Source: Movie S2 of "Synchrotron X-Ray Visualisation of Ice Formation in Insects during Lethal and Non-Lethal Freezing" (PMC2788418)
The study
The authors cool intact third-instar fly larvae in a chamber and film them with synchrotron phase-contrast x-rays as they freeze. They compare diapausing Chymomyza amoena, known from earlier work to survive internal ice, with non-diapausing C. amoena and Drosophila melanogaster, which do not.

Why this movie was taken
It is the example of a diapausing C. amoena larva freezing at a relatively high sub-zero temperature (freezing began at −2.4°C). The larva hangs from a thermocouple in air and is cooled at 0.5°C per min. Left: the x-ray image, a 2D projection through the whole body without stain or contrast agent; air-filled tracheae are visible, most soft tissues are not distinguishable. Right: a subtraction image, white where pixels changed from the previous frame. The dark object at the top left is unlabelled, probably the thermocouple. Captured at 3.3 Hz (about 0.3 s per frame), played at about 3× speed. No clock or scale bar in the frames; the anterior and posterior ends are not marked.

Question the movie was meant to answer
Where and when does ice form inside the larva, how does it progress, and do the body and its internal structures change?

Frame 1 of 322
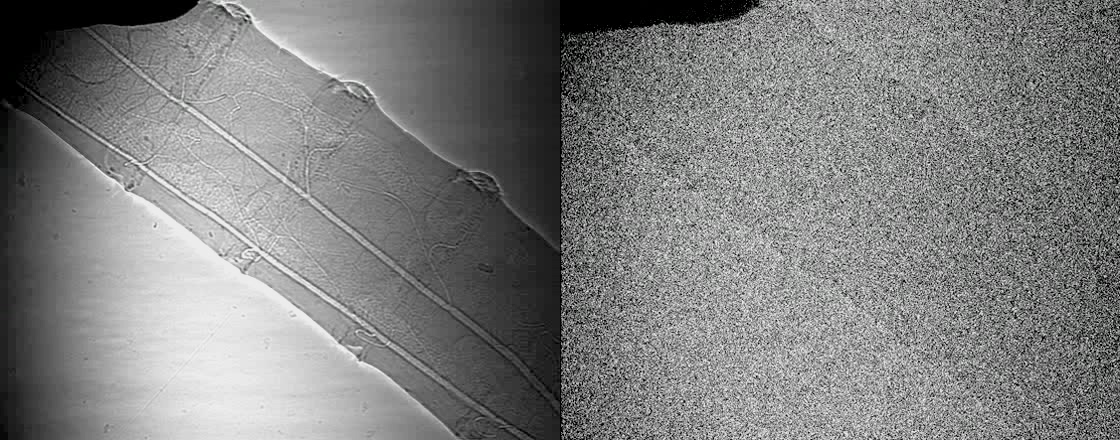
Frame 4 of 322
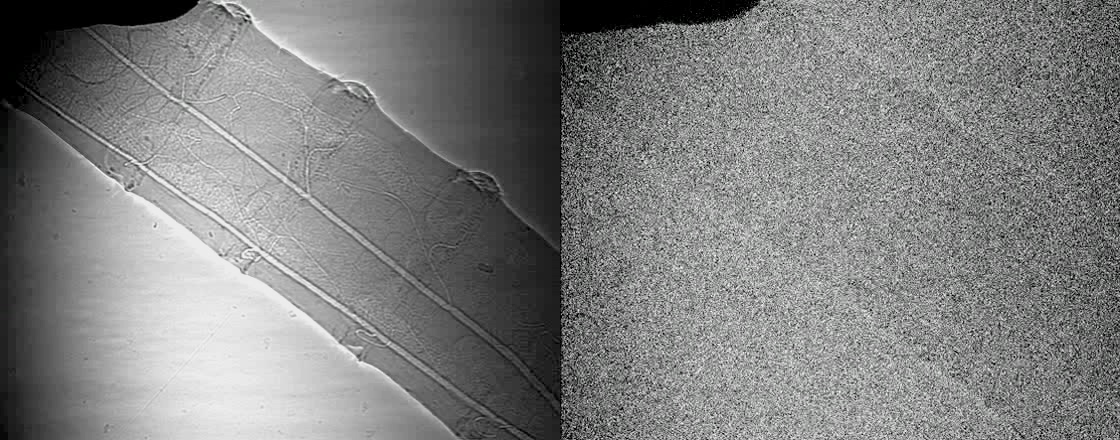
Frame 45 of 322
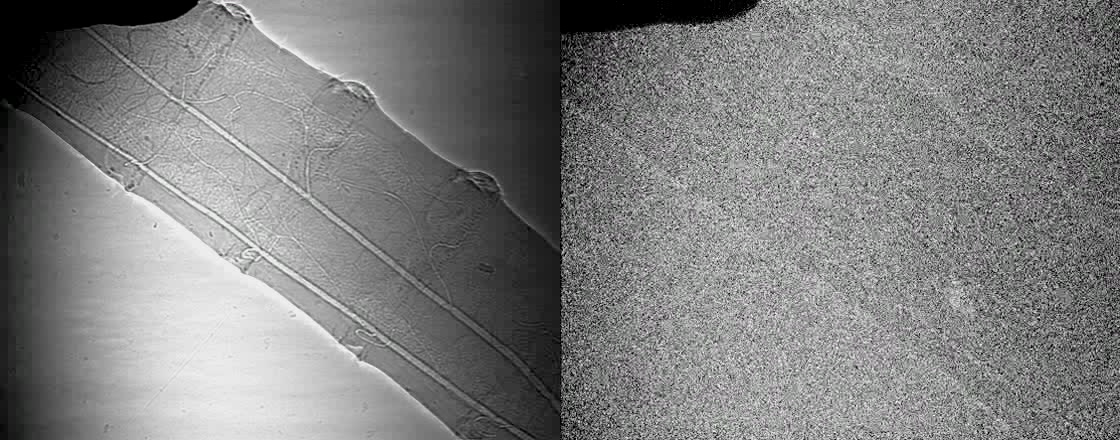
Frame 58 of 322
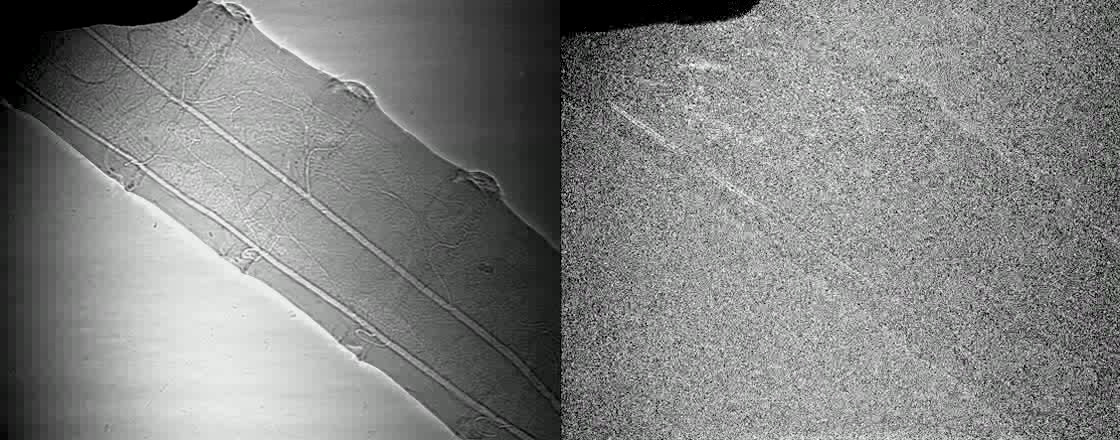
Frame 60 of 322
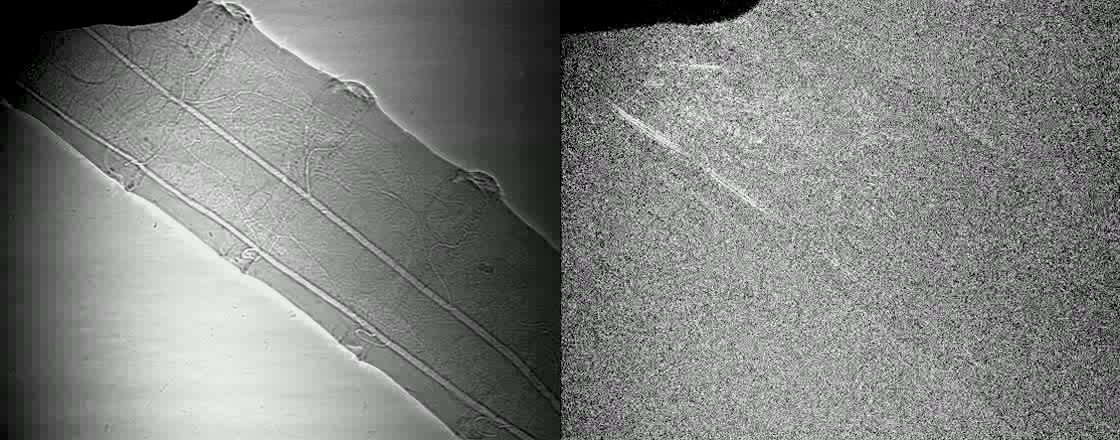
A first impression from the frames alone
The first freezing-related change follows a hairpin path before any broad spread. A single diffuse patch travels about 0.4 body widths per second, turns back near the far end of the view and returns, while cuticle and trunks stay still. Notes measured lasting texture change along its outward and turning track, about 1.6 times the earlier level, and not to either side. A front in open haemolymph should fan out, so the signal seems confined to a looped tube or channel. Inference: ice may run along the gut lumen before the body cavity freezes. Gut nucleators are known in some freeze-tolerant insects. A peristaltic wave or displaced gut contents remains possible.

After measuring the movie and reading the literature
Early change patch follows a hairpin path
In one winter-dormant fly larva, seconds before ice spreads broadly, a small patch of change runs down the body, turns round and comes back, as if ice were following a folded tube such as the gut, but the tube cannot be seen and it is not proved that the patch is ice.

What this movie cannot settle comes first. The gut is not visible, the x-ray panel refreshes only every 24 frames, and lasting change along the whole track did not stand out from shifted copies of the track. So the path is real, but that it is ice, and that it is gut, remain inferences from one larva.

The path itself is clear. A small patch appears on the thermocouple side at frames 26-28, runs toward the posterior, turns inside the view at about frame 40 and comes back between the tracheal trunks by frame 50. Twenty of 22 picked positions exceed z 5, against a maximum of 3.5 anywhere in 19 earlier frames. It covers about 1.8 mm at 0.27 mm/s, or 0.4 body widths per second.

At frame 49, while the patch is still returning, a different front starts and grows as a disc across the thermocouple half. That is what ice in open body fluid should do, and the contrast is the best evidence that the earlier signal was confined. The front begins near the track, but over a third of the body lies equally close, so a breakthrough from tube to cavity is only suggested.

Several measurements go the other way. The larva shifts in frames 3 and 9 and flashes locally in frames 23-24, so the patch is not strictly the first change. A fine tracheal branch flashes ahead of the patch, during its passage and after it, which suggests something mechanical. Change left behind is local to the outbound leg and the turn, with a texture gain only at the turn and no clear trace on the return. Pushed or squeezed gut contents therefore remain a serious rival.

The paper does not describe the path. Its figure of this larva skips the interval, and it reports separate gut freezing only once, late, in a non-diapausing larva. None of five other movies shows a hairpin, though two were read at every second frame and two freeze too fast to test.

Gut-first freezing is already stated for freeze-tolerant insects, such as the alpine weta. At best this is a filmed case of that in a fly. The deciding tests are a dense gut marker in fed and emptied diapausing larvae, held just above freezing as well as frozen, and the authors' uncompressed images.

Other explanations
1. Movement of gut wall or contents (peristalsis, or fluid pushed by ice growing out of view near the thermocouple), 25%. For: whole-larva and local flashes just before; tracheal branch flashing ahead of, during and after passage; no clear lasting change on the return leg and none special overall. Against: paper says chilled larvae had ceased moving; no such patch before freezing in the frames tested; persistent texture gain at the turn.
2. Ice tip threading a cleft of body-cavity fluid between organs, 20%. For: haemolymph is continuous and projection hides depth. Against: the later front does fan out.
3. Ice in a Malpighian tubule or salivary gland, 10%. For: narrow looped tubes, named in the paper as possibly visible. Against: no tube traced along the path.
4. Display artefact, or separate events read as one path, 5%. Against: orderly positions over 24 frames through the turn, absent in 19 earlier frames. For: the fixed flashing spot confuses f33-34.

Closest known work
PMC9860888 (review, passages read), nearest in idea: freezing in freeze-tolerant insects typically begins in the gut lumen; in the weta Hemideina maori it begins in the hindgut and may cross gut cells to nucleate haemolymph. Same proposed order; differs in being large New Zealand insects, and the passages read show no filmed path.
PMC2788418 (source, opened), nearest in method and genus: gut freezing seen once, late, in another larva. What is left as new: the hairpin path and its speed in one diapausing fly larva, with its nature unproved.
PMC2586655 (opened, passages): MRI of frozen gall larvae; no moving front in the passages read.
PMC8990518 (opened, passages): confined dendritic ice in water at 4.8-10.6 C supercooling; outside this range, so not a test of the speed here.
PMC10880108 (opened, passages): Chymomyza costata inoculative freezing starts between -1 and -3 C; no ice path.
PMC6802181 (title and abstract opening only): x-ray imaging of freezing grape buds.

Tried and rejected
Raw tracking of the left panel (impossible: keyframe refresh only). Lasting change against 1141 shifted tracks (ordinary in size, marginal in texture). Later isolated events as proof that the track was already frozen: several (about f184, f269) overlap the track in projection, which does not help the reading and does not exclude it. Same path in five other movies (none). The f49 front beginning beside the track as proof of breakthrough (37% of body equally close).

